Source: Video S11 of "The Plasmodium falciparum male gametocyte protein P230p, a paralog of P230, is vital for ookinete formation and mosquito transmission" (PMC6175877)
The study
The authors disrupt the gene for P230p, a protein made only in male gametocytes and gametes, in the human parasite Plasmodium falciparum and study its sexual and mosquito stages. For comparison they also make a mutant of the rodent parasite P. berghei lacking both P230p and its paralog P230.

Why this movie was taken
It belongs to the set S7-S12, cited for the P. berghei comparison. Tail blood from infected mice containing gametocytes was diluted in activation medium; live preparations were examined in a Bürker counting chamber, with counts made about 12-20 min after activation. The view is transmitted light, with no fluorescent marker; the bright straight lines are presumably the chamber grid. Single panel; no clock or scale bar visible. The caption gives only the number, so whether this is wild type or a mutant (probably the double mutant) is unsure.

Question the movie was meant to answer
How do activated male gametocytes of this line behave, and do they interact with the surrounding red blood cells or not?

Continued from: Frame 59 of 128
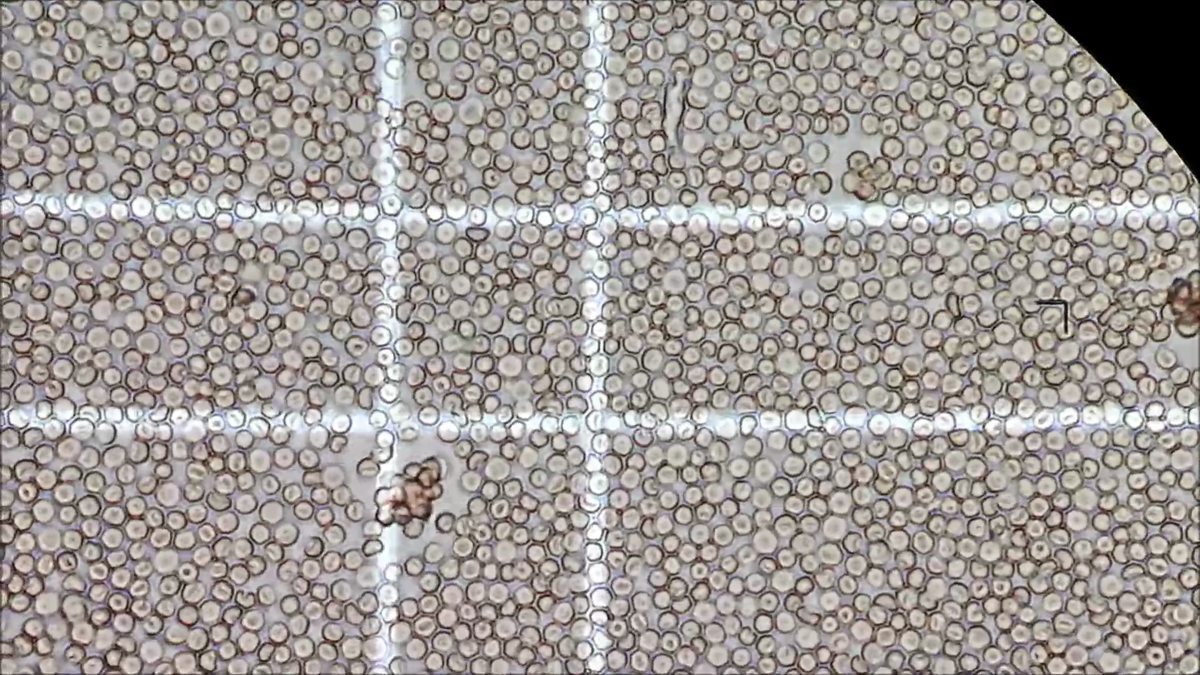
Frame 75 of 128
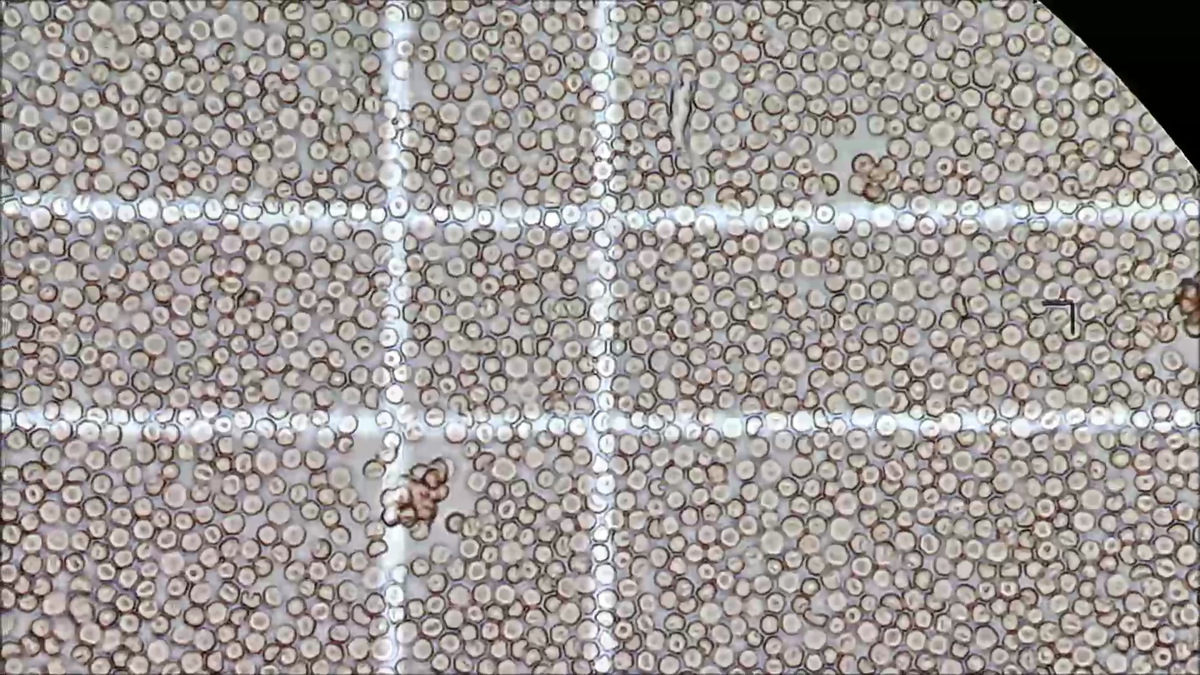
The rosette is the most active group over this interval. Its central and lower cells exchange overlaps repeatedly and end in a different arrangement, while all about six cells remain and the single cells around the clear patch do not move. Such sustained shuffling without loss is what a beating male attached to several red cells would produce. Passive cells that had settled together would be expected to stay still.

The large clump keeps its members and its place against the grid. Its outline looks different at the end mainly because the whole picture changes quality partway through, so this is not good evidence of rocking there. The two red cells that moved off its rim do not return: one now touches the free layer, and the other lies beside a free cell across the grid line.

Red cells in the neighbouring grid square keep their partners, including a misshapen one just below a grid line, so no unattached male is visibly pushing through that patch.

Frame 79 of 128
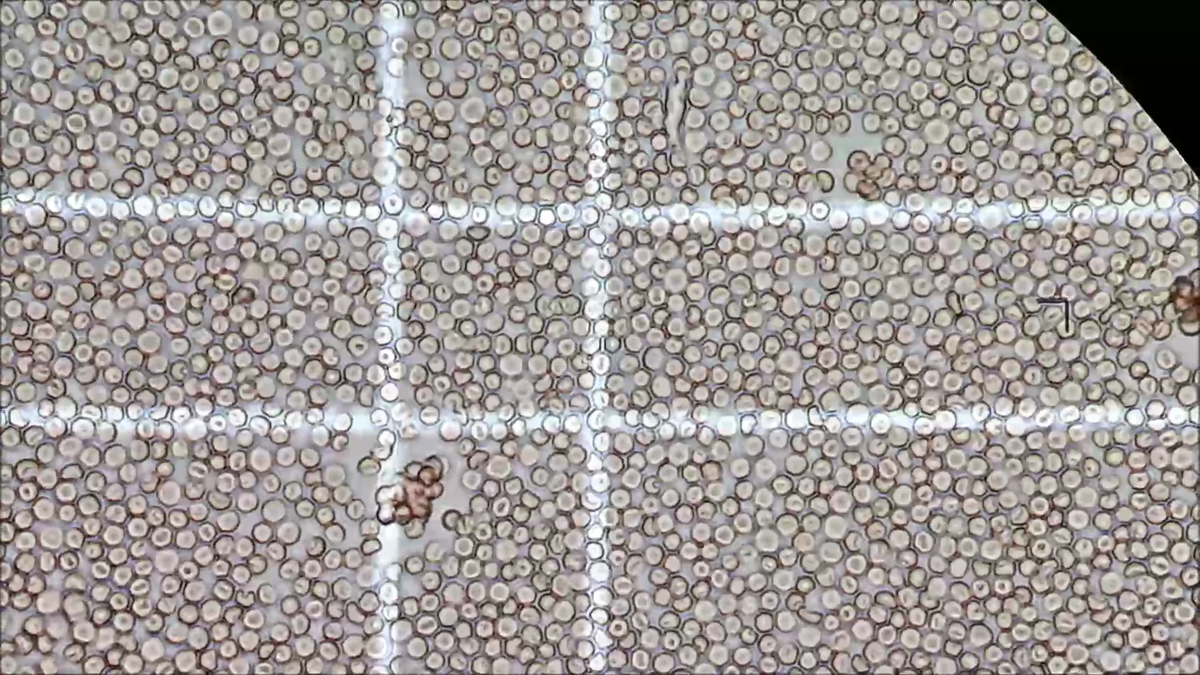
The red cells of the rosette keep changing their overlap, while the free cells around its clear patch hold their places. Its lower and central cells shift most, by a fraction of a cell width, and it loses no member. The change exceeds that of every comparable patch of free cells, over only four frames and without a matching change in the layer, so focus is unlikely to be the cause. This continues the pattern expected of a male gamete beating among attached cells, though no flagellum is resolved.

The large clump by the grid line shows a slight shift on the side away from the grid line and neither captures nor releases a cell. In the central grid square, the misshapen red cell and a larger, pale, granular body hold their positions, and the red cells touching them are not jostled. The pale body may be a white blood cell, although overlapping red cells are equally possible. This patch gives no sign of an unattached, beating male.

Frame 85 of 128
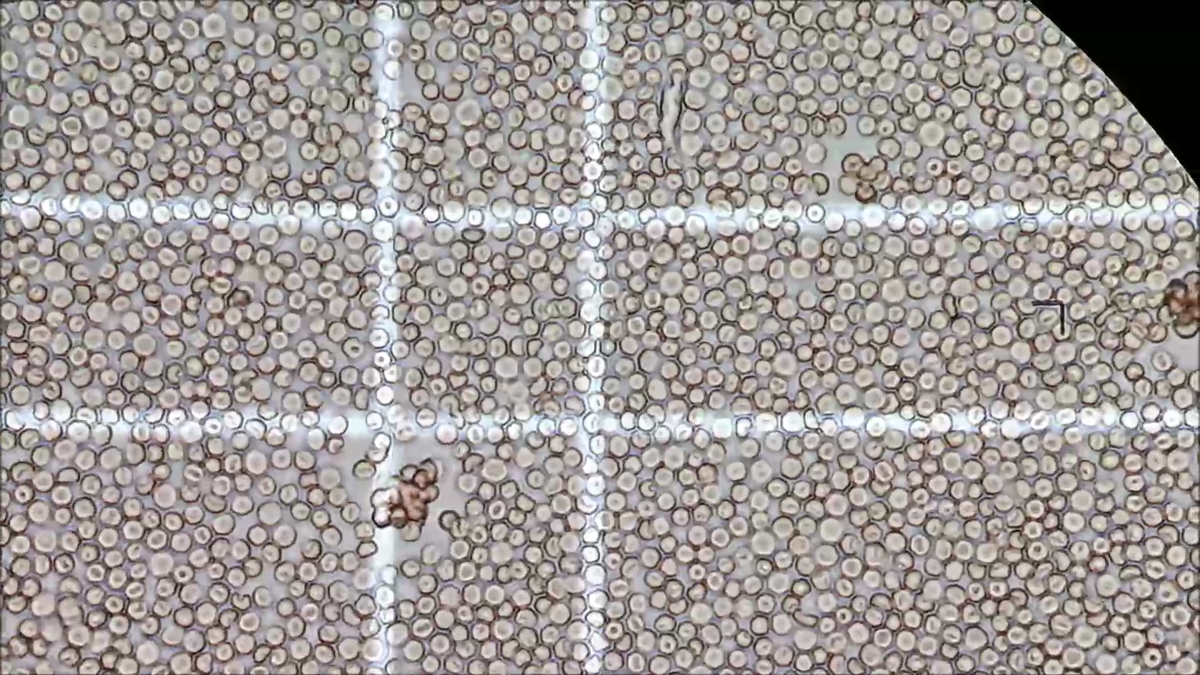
The rosette's bound red cells shift strongly against one another, while the free layer beside them stays settled. The lowest cell turns and its overlaps change from frame to frame, yet the group keeps its members and its place. A force inside the group, most likely a beating male held among the cells, explains this better than focus, because other overlapping cells in the field do not change with it. The large clump is much quieter: one side shifts slightly, and its outline otherwise stays as it was.

Shared drift brings slightly more of the edge clump into view, showing red cells grouped around a common centre. An exflagellation centre could look like this, but so could a passive aggregate. The elongated cells beside it hold their alignment, and a narrow, dark cell farther away, probably a red cell on edge, does not jostle its neighbours. No new capture is visible.

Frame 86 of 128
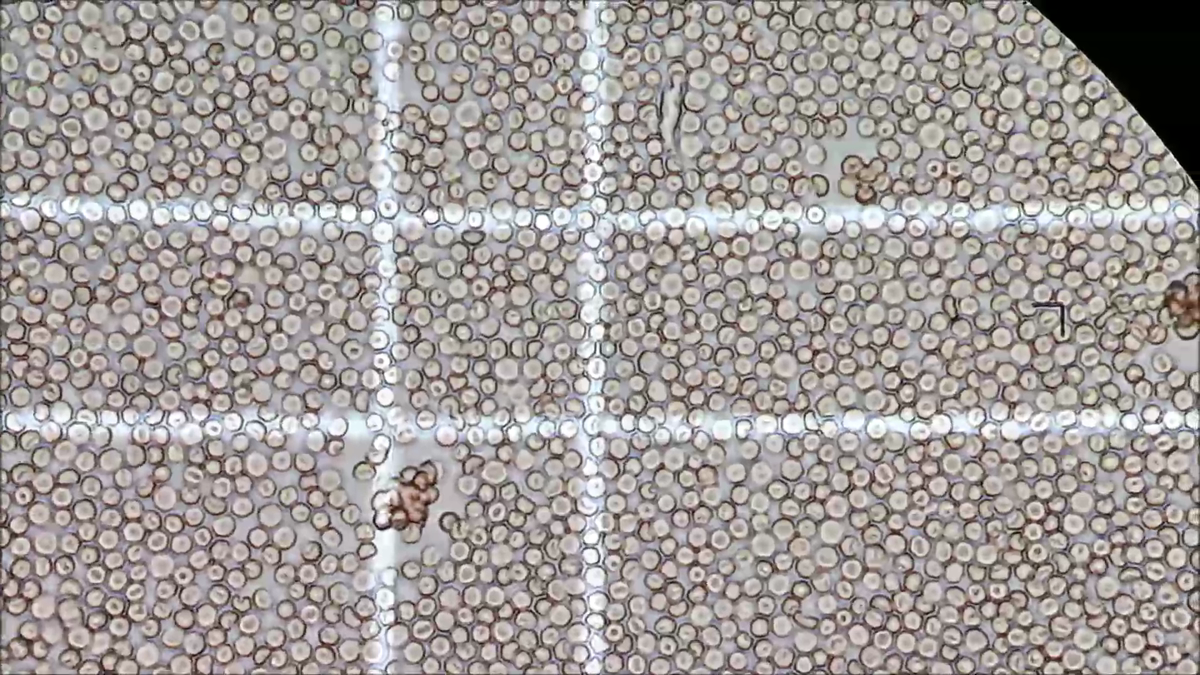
The red cells barely reorganise over this single-frame step. The rosette keeps the same arrangement, with a slight internal shift that still exceeds that of nearly all free patches, and the large clump shifts slightly on its grid-line side. A beating male could leave such small traces between neighbouring frames, but one step alone cannot separate them from chance. The visible part of the edge clump keeps its outline, the lone cell in the neighbouring gap stays free, and the elongated cells beside that clump are neither stretched nor released.

The free layer is steady, with no patch jostled by an unattached male. It includes some noticeably larger, paler red cells, probably reticulocytes, which are common in infected mice and are the host cells P. berghei prefers. They remain dispersed among smaller neighbours, so nothing here shows a gamete selectively gathering them.

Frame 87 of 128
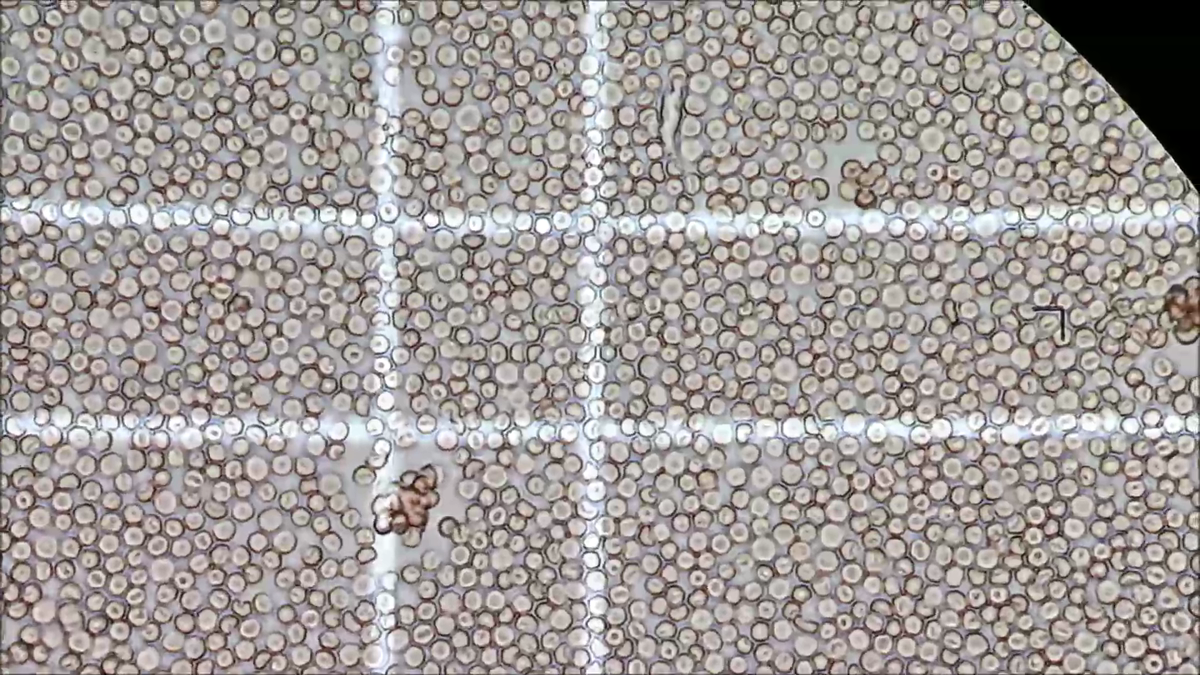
The rosette shifts from within even over this single-frame step: its central overlap changes more than any patch of free cells, while all its members stay. A force that moves these cells between neighbouring frames, with the layer around them still, fits a male beating among attached cells. The large clump is nearly as steady as the layer, the visible part of the edge clump keeps its outline, and the elongated cells beside it are neither pulled straighter nor released. The lone cell in the neighbouring gap also stays free. Apart from the rosette, the groups move mainly together with the grid, so neither fluid flow nor a gamete is needed to explain that displacement.

One free red cell near the rosette has a small dark spot at its centre. It could hold a pigmented parasite, but a central dimple slightly out of focus would look similar, and neither it nor its neighbours are jostled.

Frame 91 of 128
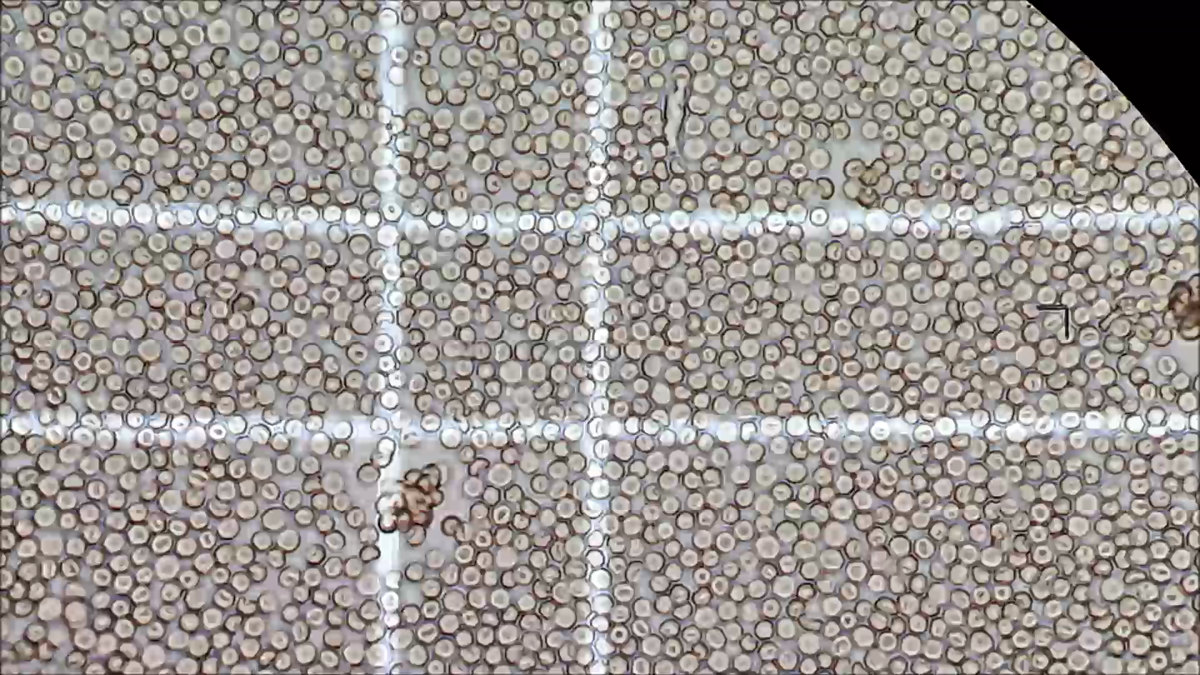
The rosette keeps rearranging while the rest of the field stays settled. From frame 87 to 89 its central cell changes its overlap with those beside it, more than nearly all the free layer, and no member leaves. At frame 91 its cells look paler and more separate, but free cells across the whole field change sharpness and contrast at that same step, so this last opening is not evidence of pulling. The earlier shifts come before that change and still favour a male beating among attached cells.

The large clump holds its shape, and none of the groups captures, releases or draws in a red cell. The dark spot in the free red cell near the rosette also fades at frame 91, so it is poor evidence for a pigmented parasite. The lone cell by the edge clump stays free and the elongated cells keep their alignment. No unattached, beating male is visible.

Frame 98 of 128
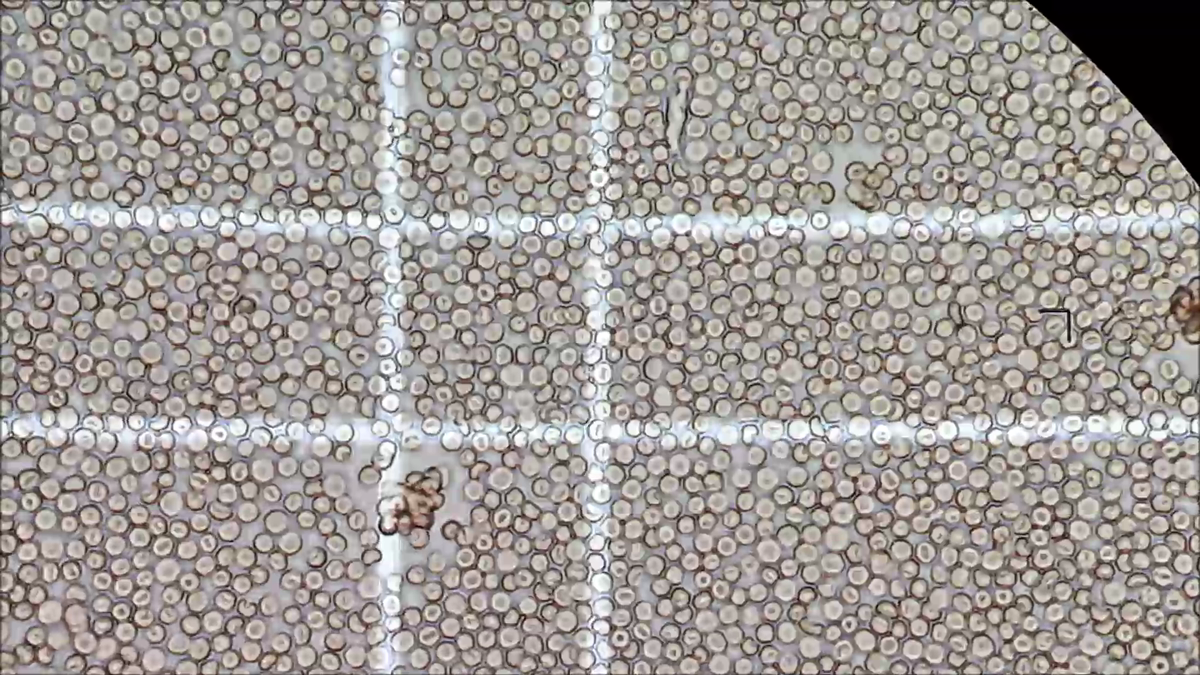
The rosette stays active through this interval. Its central and lower cells change their overlaps in nearly every step, its lowest cell tilts and flattens, and none of its members leaves. The free layer, including other overlapping cells, does not change in the same way, so focus or image quality cannot account for it. A male gamete beating among these cells remains the best explanation, although no flagellum is resolved.

The large clump is quieter, with a slight shift on the side away from the grid line and no capture or release. The visible part of the edge clump shows no lasting rearrangement.

The dark spot in the free red cell near the rosette is visible again, so its fading does not argue against a parasite; a central dimple is still equally possible. That cell and the overlapping cells close to the curved field edge are not jostled by anything between them. The interval shows movement within a stable group, with no sign of recruitment or of an unattached, beating male.

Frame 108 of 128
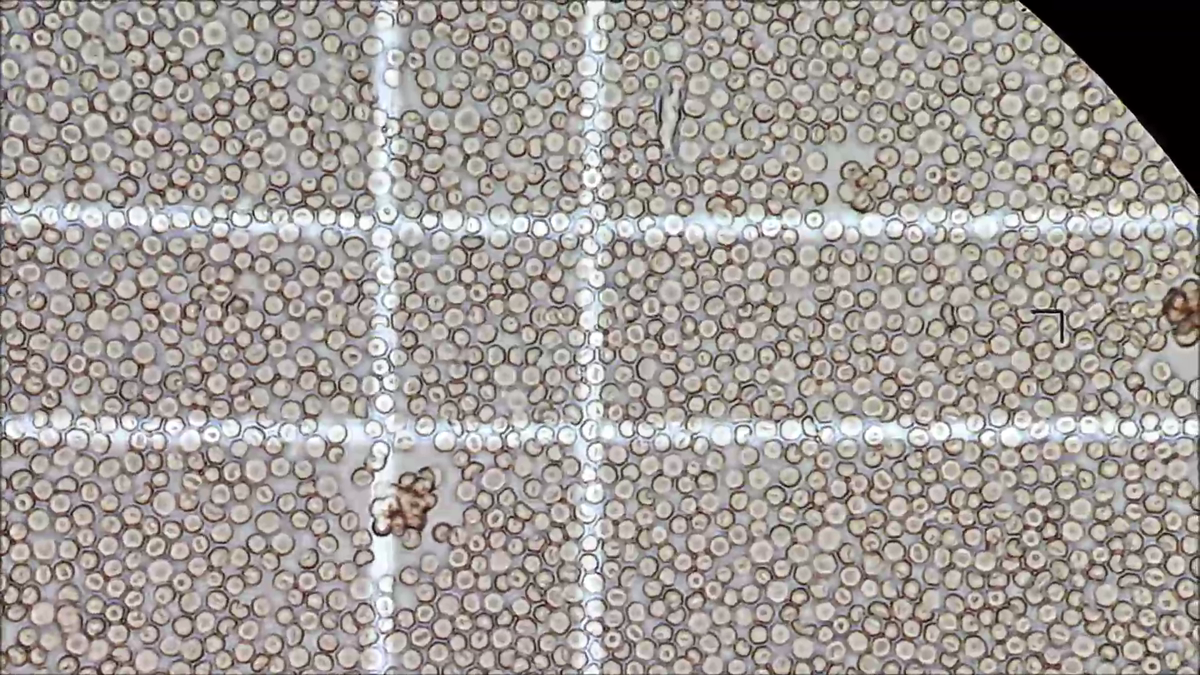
The red cells of the rosette shift strongly against one another while the free layer around them holds its places. The lowest cell turns and spreads, the central overlap changes, and the group of about six ends as a more open ring without losing a cell. Free neighbours are about equally sharp at the start and end, so the force is within the group. A male gamete beating while held among attached red cells would produce this rocking without net travel. Loosely stuck cells could resettle once, but would not be expected to keep moving; no flagellum is resolved.

The large clump by the grid line changes no more than the free layer does and gains or loses no cell. Its male, if it has one, is probably weak or resting here.

Shared drift, not movement of its own, brings more of the edge clump into view. The elongated cells beside it keep their alignment, and the lone cell in the gap stays free. No new capture is visible, nor any unattached male jostling the layer.

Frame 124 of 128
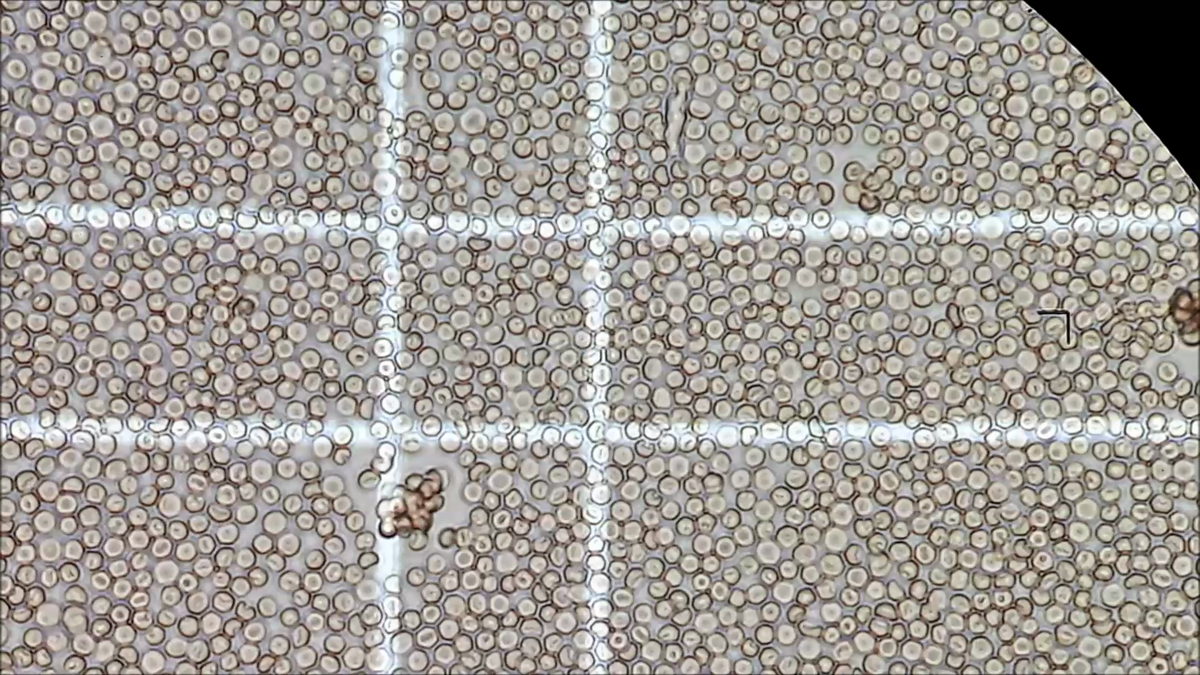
The rosette's red cells keep changing position against one another, far more than any patch of free cells. They pass through several overlaps, with the lowest cell turning and the central cell sliding across its partners, yet none leaves. Loosely stuck cells that were merely resettling should approach one resting arrangement. Movement that goes on at every stage fits a continuing internal force, probably a male gamete beating while attached to these cells, although no flagellum is resolved.

The large clump moves much less. A few of its upper cells shift late in the interval, but its overall outline changes little more than the free layer, and it gains or loses no cell. Activity there is therefore weak or intermittent.

The edge clump moves partly out of view with the shared drift, and the lone cell beside it remains free. There is no visible recruitment and no unattached male jostling the layer. Because the line is uncertain, this cannot show whether such adhesion needs P230 or P230p.

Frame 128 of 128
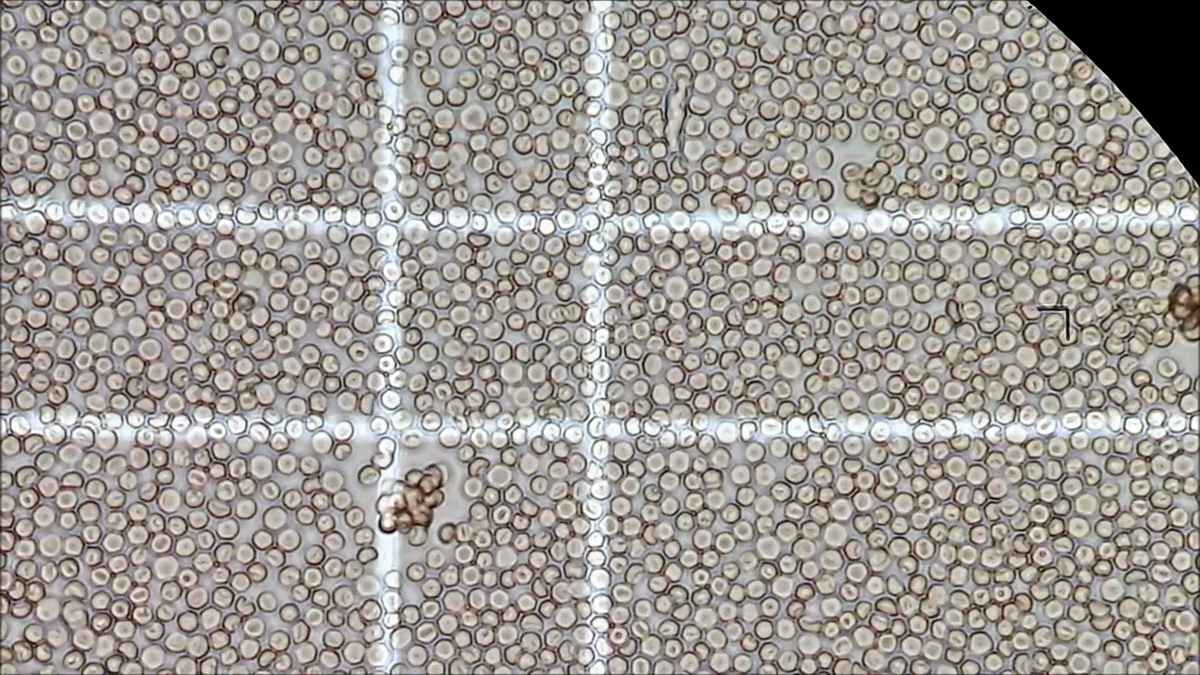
The rosette is still moving from within as the movie ends: its upper and lower cells shift their overlaps over the last few frames, far more than any patch of free cells, and all its members stay bound. The large clump is now as steady as the layer around it. This contrast argues against focus or drift, which would affect both, and leaves an attached, beating male as the probable cause in the rosette, although no flagellum is resolved.

The two red cells that had left the rim of the large clump remain outside it, separated by clear fluid. The lone cell beside the edge clump stays free and the elongated cells keep their alignment, so neither recruitment nor tugging is visible there. Nor does an unattached male jostle the free layer.

Overall, the movie shows lasting red cell clusters, at least one of which moves throughout. That resembles established exflagellation centres, but without a known genotype it cannot show whether P230 or P230p is needed for the binding.

